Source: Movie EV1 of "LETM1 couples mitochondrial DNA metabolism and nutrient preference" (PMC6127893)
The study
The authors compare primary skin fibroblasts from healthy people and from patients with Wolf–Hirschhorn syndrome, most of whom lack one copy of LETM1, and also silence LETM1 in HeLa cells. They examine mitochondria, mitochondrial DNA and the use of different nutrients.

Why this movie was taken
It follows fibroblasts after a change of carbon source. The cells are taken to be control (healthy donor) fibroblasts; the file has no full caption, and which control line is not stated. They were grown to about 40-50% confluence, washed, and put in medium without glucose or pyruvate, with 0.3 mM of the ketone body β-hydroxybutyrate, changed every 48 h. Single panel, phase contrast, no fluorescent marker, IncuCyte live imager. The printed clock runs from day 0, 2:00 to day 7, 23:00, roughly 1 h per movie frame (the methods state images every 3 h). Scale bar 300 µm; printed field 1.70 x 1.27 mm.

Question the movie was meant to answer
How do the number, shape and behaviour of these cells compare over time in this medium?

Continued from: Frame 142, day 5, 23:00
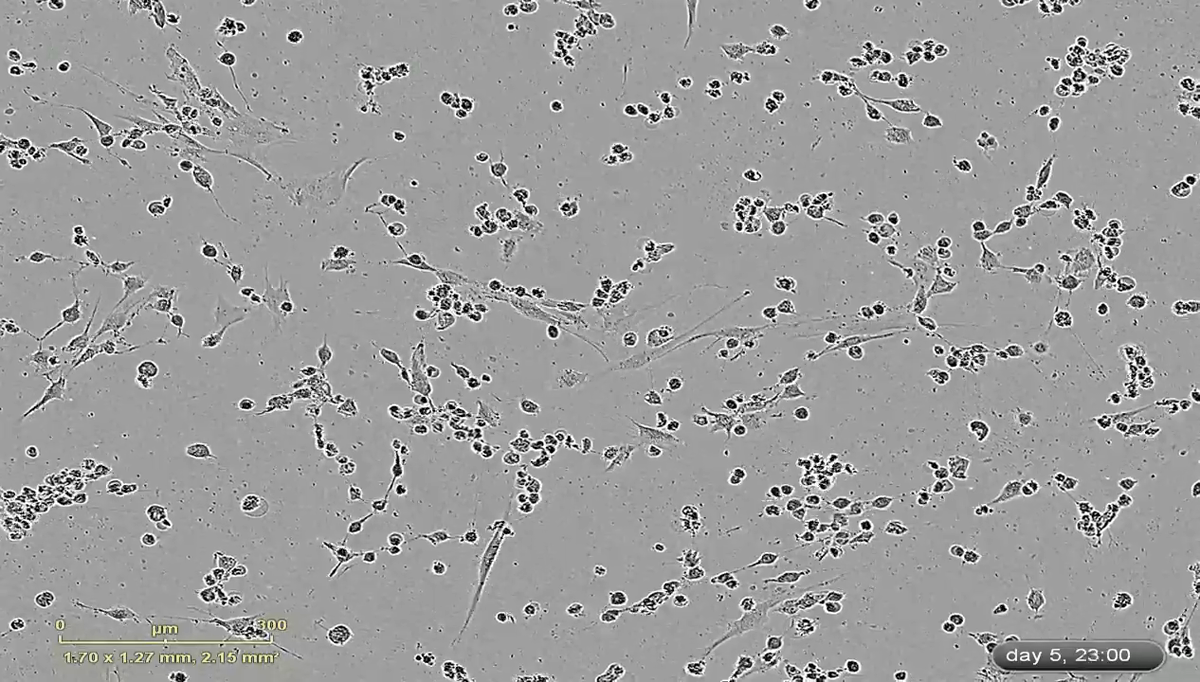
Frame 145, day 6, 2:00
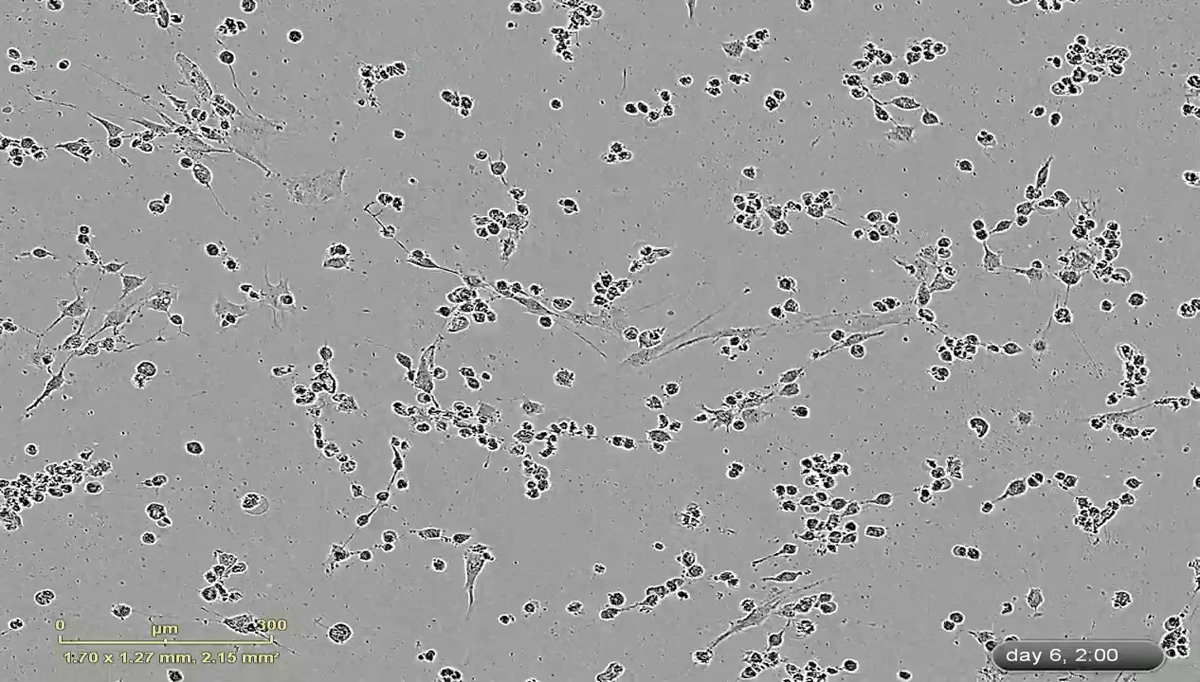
The last holdouts are now failing too: fibroblasts that resisted the main wave of death are losing their anchorage. The spindle below the middle, which I suspected was contracting, draws in its upper end, carrying small attached bodies with it, and is a short wedge by 2:00, with the largest step in the final hour. The concave-edged cell at upper left loses its long horn and becomes a smaller granular patch. Right of the middle, two ragged, part-spread cells round up. Adhesions probably give way one end at a time under residual actomyosin tension, so staying spread at 23:00 marked delay rather than lasting tolerance.

Rounded cells also diverge: near the middle, one dense body turns pale and spiky by 2:00, while a pale, flat neighbour compacts and darkens. The first could be leaking or reflattening; the second shows that pallor alone does not prove lysis. The ballooned cell persists, and several thin cells across the middle remain stretched.

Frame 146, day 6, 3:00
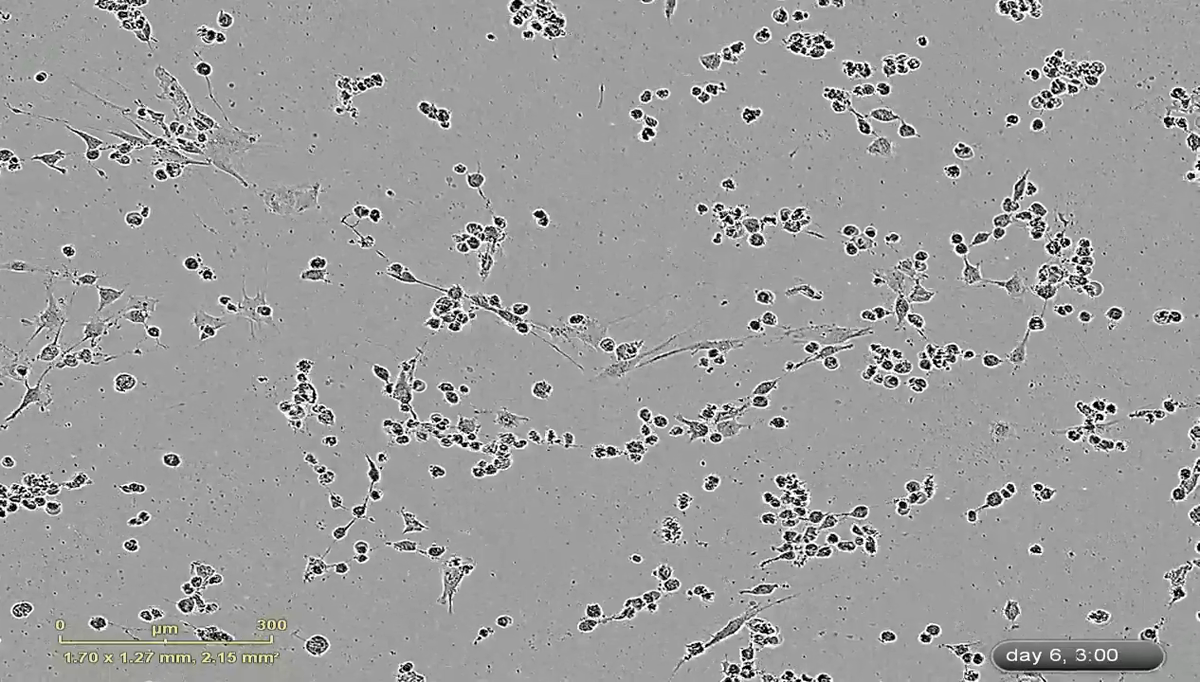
Many dead fibroblasts turn out to be only loosely attached, while those still spread are held by real adhesions. Within this single hour, several compact clumps vanish from the right side and an equally compact group appears on bare substrate right of the middle, next to cells that have barely moved. Rounded cells could not crawl that far so fast, so fluid flow probably carried them. The whole field has also shifted by nearly 40 µm, suggesting that the plate was handled, perhaps for the medium change due near 144 hours. The ballooned cell is gone from its place, probably dislodged, so its fate is lost.

Some displacement of bodies is therefore mechanical; my traction argument still fits bodies joined by visible strands, but not every cluster. Loss by washing would also make later counts understate death.

Retraction goes on: a broad, frayed cell near the bottom narrows to a thin spindle, while the wedge and the concave-edged patch hold on. Yet the two pale, rounded cells on the right both flatten within the hour. One now lies as a broad granular cell; the other tapers toward a round body at the ring of clumps above it. Reflattening makes simple lysis unlikely, though the second may partly have been pulled. Any effect of fresh medium is limited to such single cells.

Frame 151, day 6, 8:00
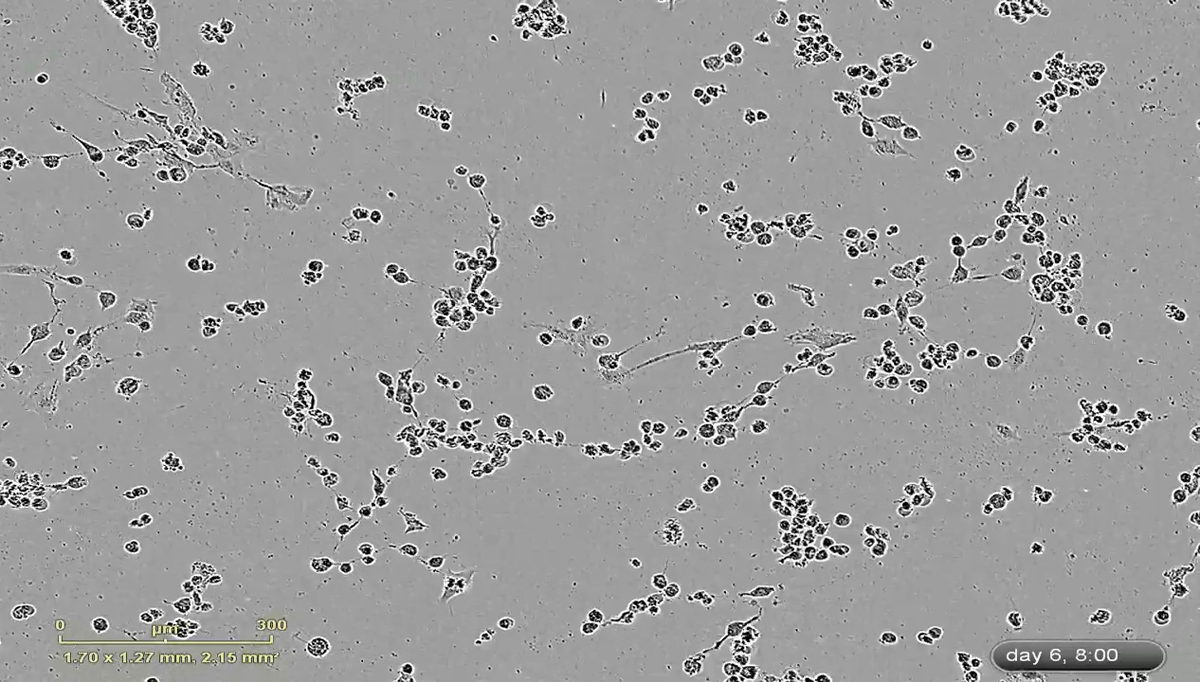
Most of the remaining fibroblasts keep losing anchorage, so any medium change near 144 hours has not rescued the culture after five hours. The bundle of elongated cells across the middle gives way in stages: its long tail breaks up by about 4:00, the cells shorten over the next two hours, and by 7:00 they have been drawn into the knot of round bodies at their left end. Shortening toward the still-attached end fits residual actomyosin tension. Nearby, a flat, frayed cell rounds up in about two hours. The spindle near the bottom stays thin and stretched until about 6:00, then contracts into a rounded body with a trailing strand, and the wedge shrinks to a small star.

A few cells still resist. The lone cell on the right that had rounded, paled and flattened again now puts out a thin, pale lamella and a pointed process onto bare substrate at 5:00 to 6:00. No neighbour pulls it, so this is the clearest sign here of actin-driven spreading by a surviving cell. The concave-edged patch at upper left stretches to touch a process from the neighbouring group, and a small cell at upper right broadens, although pulling could stretch the first and passive slackening flatten the second.

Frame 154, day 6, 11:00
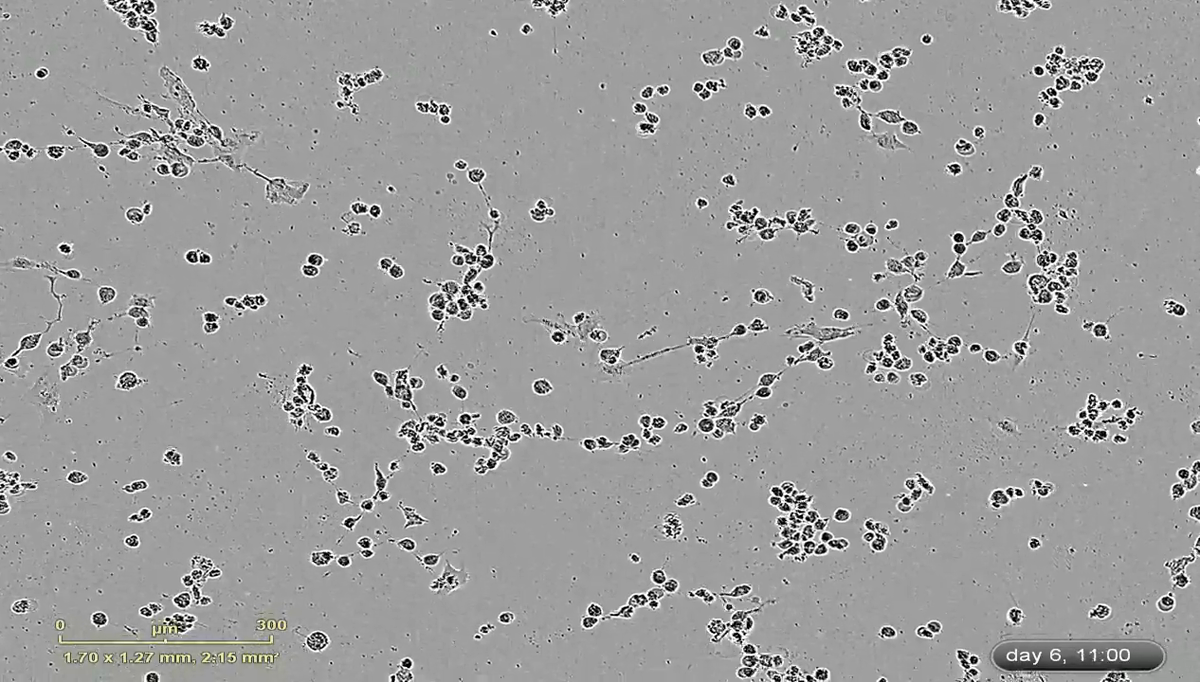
The surviving network is coming apart at its thin bridges, as fibroblasts that were still linked pull in or break free. Right of the middle, the process joining a triangular cell to its neighbour parts within the first hour. The neighbour draws up into a compact oval that does not respread, while a stub stays on the triangular cell, so the link was probably under tension and failed at one end. Near the centre, a cell's long, thin tail breaks up later, leaving a fragment on bare substrate. That suggests the membrane or cytoskeleton severed before the adhesions let go.

Elsewhere the cells contract rather than snap: the flat cell below the right-hand cluster rounds up over about two hours, still tethered upward, and the spindle near the bottom is gathered into a clump.

The concave-edged patch and the broad cell right of the centre remain spread, though neither clearly advances. Eight hours after any medium change, there is still no general recovery.

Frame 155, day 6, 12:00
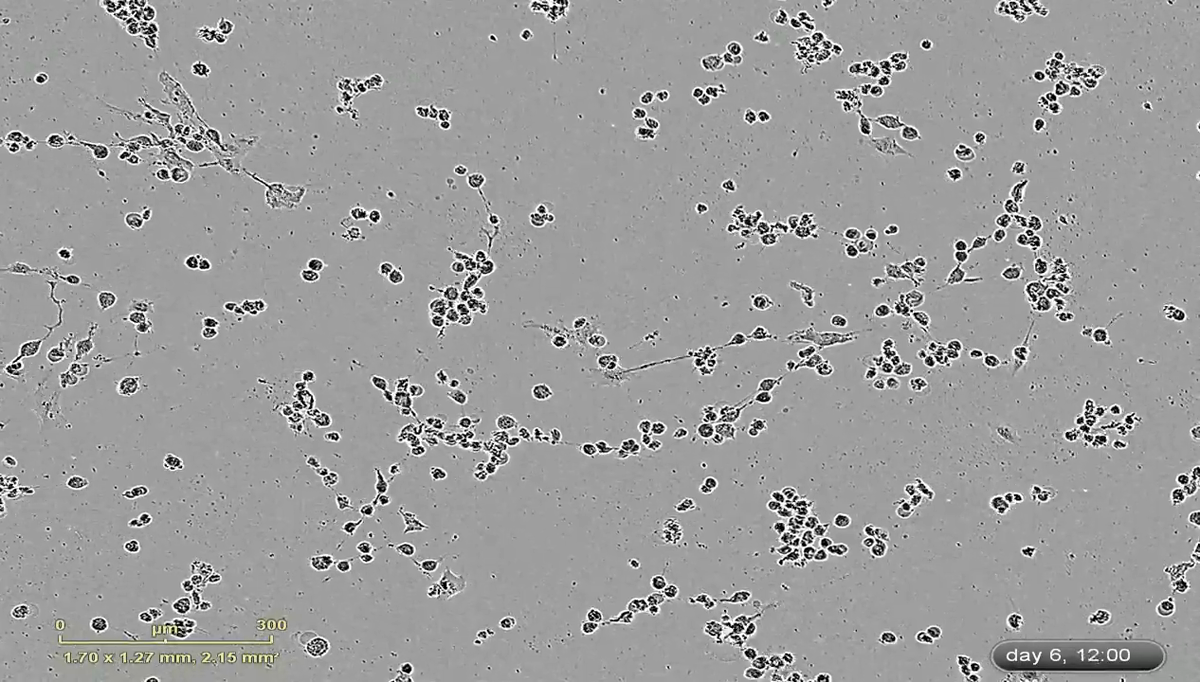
Death continues at a low rate among the few fibroblasts that still had some shape. In the small group right of the middle, a short, elongated cell wedged between round neighbours collapses within the hour into a lumpy body, leaving a faint scrap beside it. The lumpiness suggests blebbing, in which contracting cortical actomyosin pushes membrane outward, and the scrap may be membrane or matrix left at old adhesions. In the knot to its left, ragged cells also become compact and round.

The large round cell near the bottom left gains a pale, bubble-like rim on one side. This could be swelling as ion pumps fail, but a similar rim vanished from another cell earlier, so it does not prove necrosis. Near the centre, the severed tail fragment keeps its short, beaded form, with at most a faint strand trailing from it. A piece cut off from its cell body, and so from its nucleus and most of its energy supply, evidently does not fall apart within an hour.

The concave-edged patch and the broad cell right of centre stay spread without advancing. About nine hours after the suspected medium change, survival is still local, with no sign of regrowth.

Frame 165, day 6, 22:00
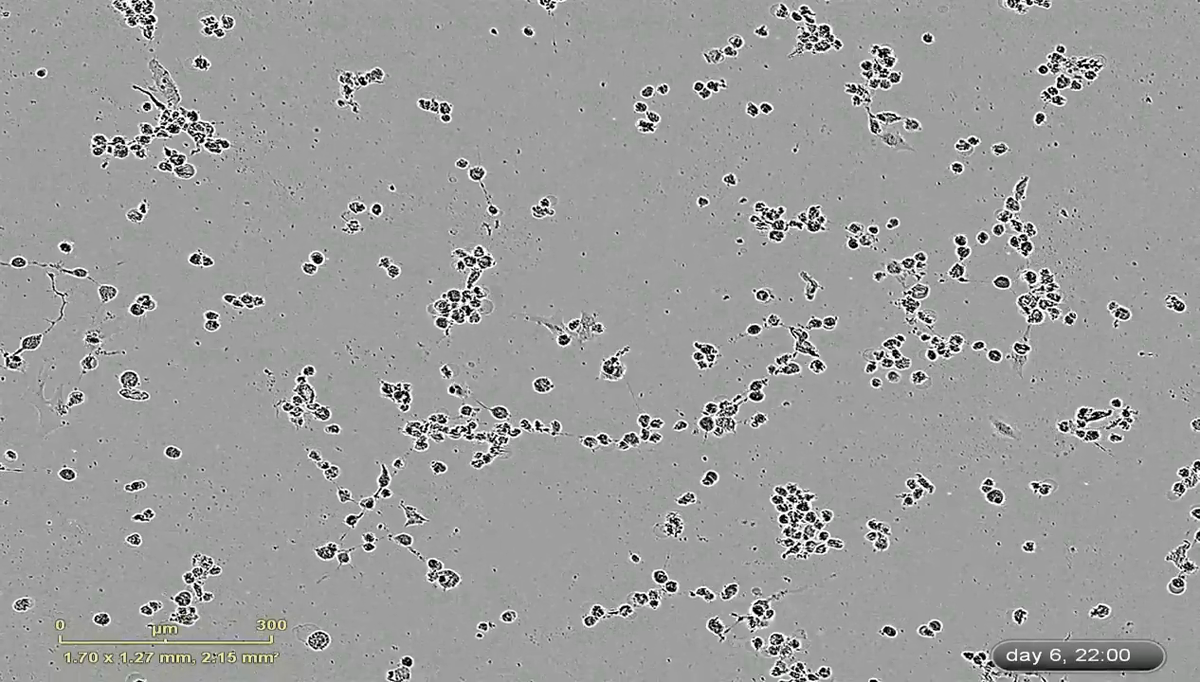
The last broadly spread fibroblasts give up their anchorage, including both cells I had singled out as holding on. The concave-edged patch at upper left goes first: within about three hours it shortens toward the neighbouring group, which by 22:00 is mostly a knot of round bodies. Its earlier stretch was perhaps a tensioned bridge rather than active protrusion. The broad cell right of centre narrows more slowly, loses its long process by about 19:00, and ends as a compact, branched body drawn against the cells below. Near the centre, a long strand is lost within about three hours, and the flat cell at its end becomes a ragged lump.

Retraction toward attached neighbours again suggests residual contractility, so death probably overtakes cells before all their ATP is gone. A few cells go the other way. The lone flat cell on the right draws out from an angular patch into a spindle by 15:00, and about then a thin thread becomes visible between the stub of the triangular cell and the compact oval that had pulled away from it. The spindle suggests a living cell remodelling its cytoskeleton; the thread could be a new process or an old strand drawn taut. A granular, elongated cell at upper left stays spread but hardly moves. Nineteen hours after the suspected medium change, no general recovery or regrowth is visible.

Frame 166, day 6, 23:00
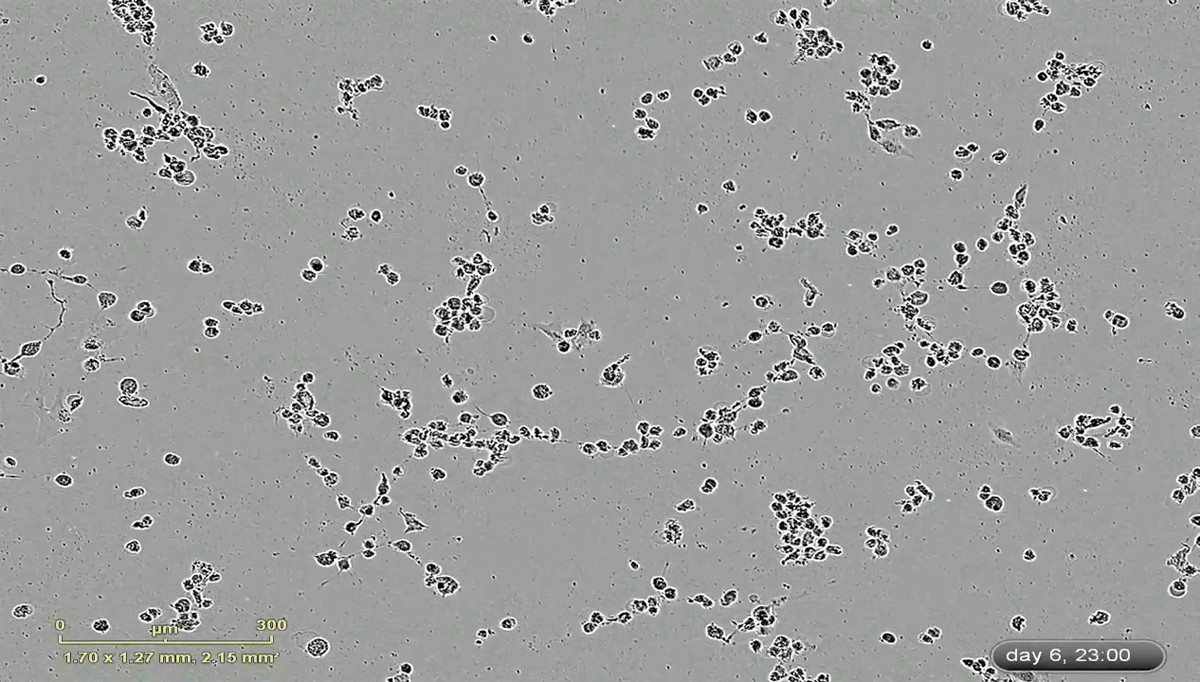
The culture is almost static over this hour, so most fibroblasts have probably finished retracting, and what remains is largely dead or dying cells held by residual adhesions, matrix and thin strands. Nearly every round body keeps its place relative to its neighbours, and the thread tying the granular lump near the centre to the chain of bodies below it neither parts nor shortens. Such strands can outlast active tension, so their presence does not show that these cells still make ATP.

One exception is the knot at upper left, where the bodies on its outer flank shift inward by roughly one cell width. Slow recoil of remaining links, or a last contraction by an attached cell, could do this; drift of loosely held bodies could too.

The granular, elongated cell above that knot and the small flat cell on the right stay spread without moving. Neither regrowth nor respreading is visible about 20 hours after the suspected medium change.

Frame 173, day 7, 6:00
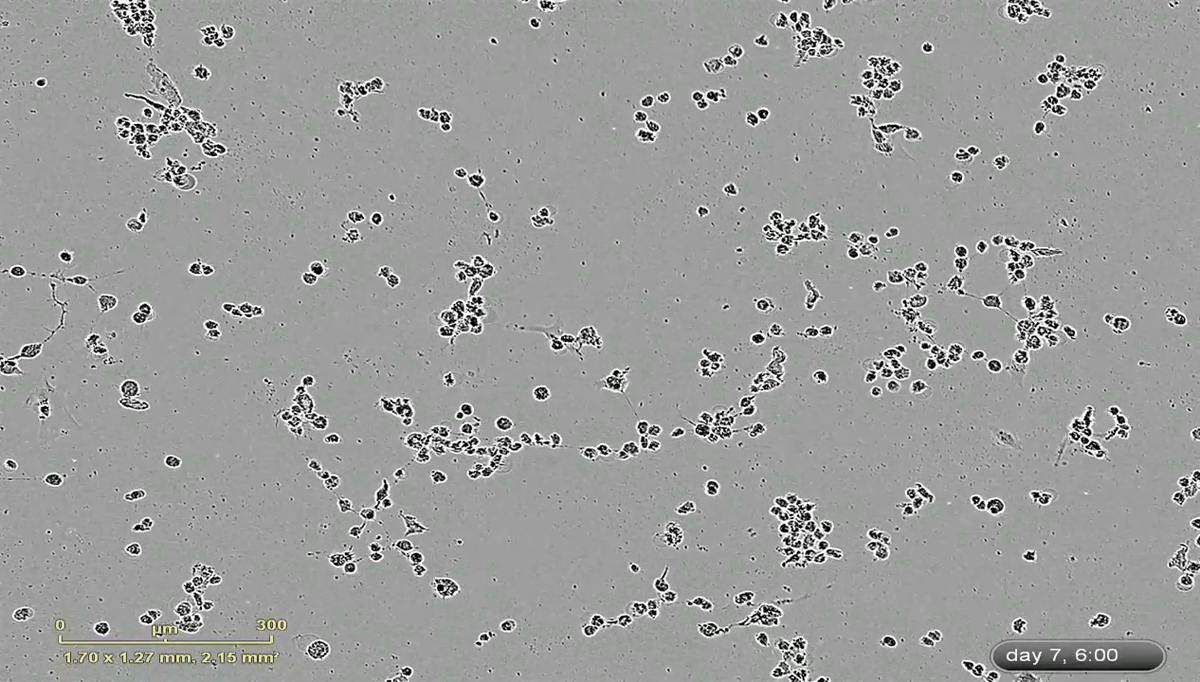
A minority of fibroblasts are still mechanically active among bodies that mostly do not move. Inside the ring on the right, the compact oval, already tied by a thread to the triangular cell, turns angular and becomes a small three-cornered cell. The existing thread thickens, a second becomes distinct toward the dense cluster, and a fine spike that points at first to bare substrate reaches the upper knot by about 5:00. A free spike is hard to explain by pulling, so some actin-driven outgrowth by a surviving cell is plausible, although the upper knot also shifts toward it.

Farther down on the right, a thin strand becomes visible from about 2:00 between a small cluster and a speck on the substrate, and is still there at 6:00. Its far end sits on a speck that was already present and does not advance, so a fine residual process drawn taut is more likely than a growing one.

Elsewhere, links give way. Right of the middle, a chain parts by about 2:00 and its cells contract into a curved group. At upper right, a spindle swings through roughly a right angle between 4:00 and 5:00, probably because one anchorage failed.

The granular cell at upper left and the lone flat one on the right stay spread. These signs of life are isolated, not recovery; no regrowth is visible.

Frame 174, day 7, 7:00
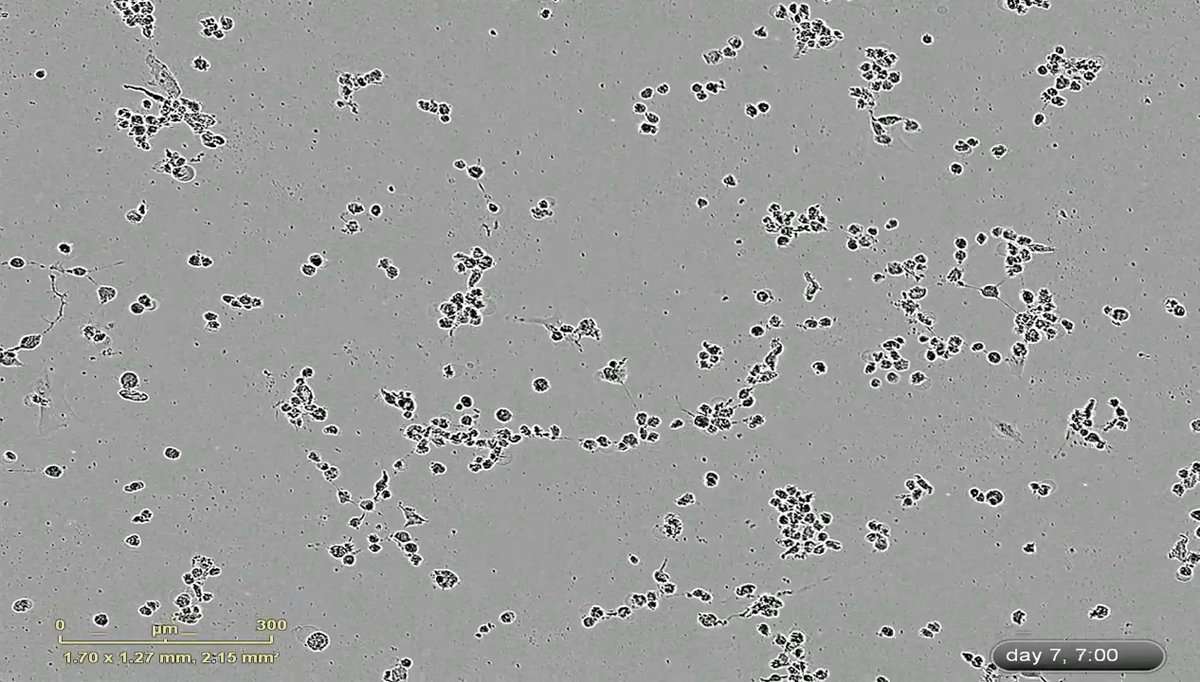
Most fibroblasts hold their positions over this hour, as expected of bodies that are now dead or dying and kept in place by residual adhesions, matrix and strands. The thread from the granular lump near the centre still reaches the chain below it. The knots and lone round bodies keep their spacing, with no new clump or scattering of the kind seen near 144 hours. The small shift of the whole field is therefore the plate or stage moving, not flow or crawling.

The clearest candidate for remaining activity is the tethered cell inside the ring on the right. It keeps threads to both sides and looks slightly more tapered, as a cell stretched between two anchors would. That could reflect its own contractility or passive pull, and one hour is too short to tell.

The granular cell at upper left and the small flat one on the right stay spread. No round body has visibly respread, and there is no regrowth.

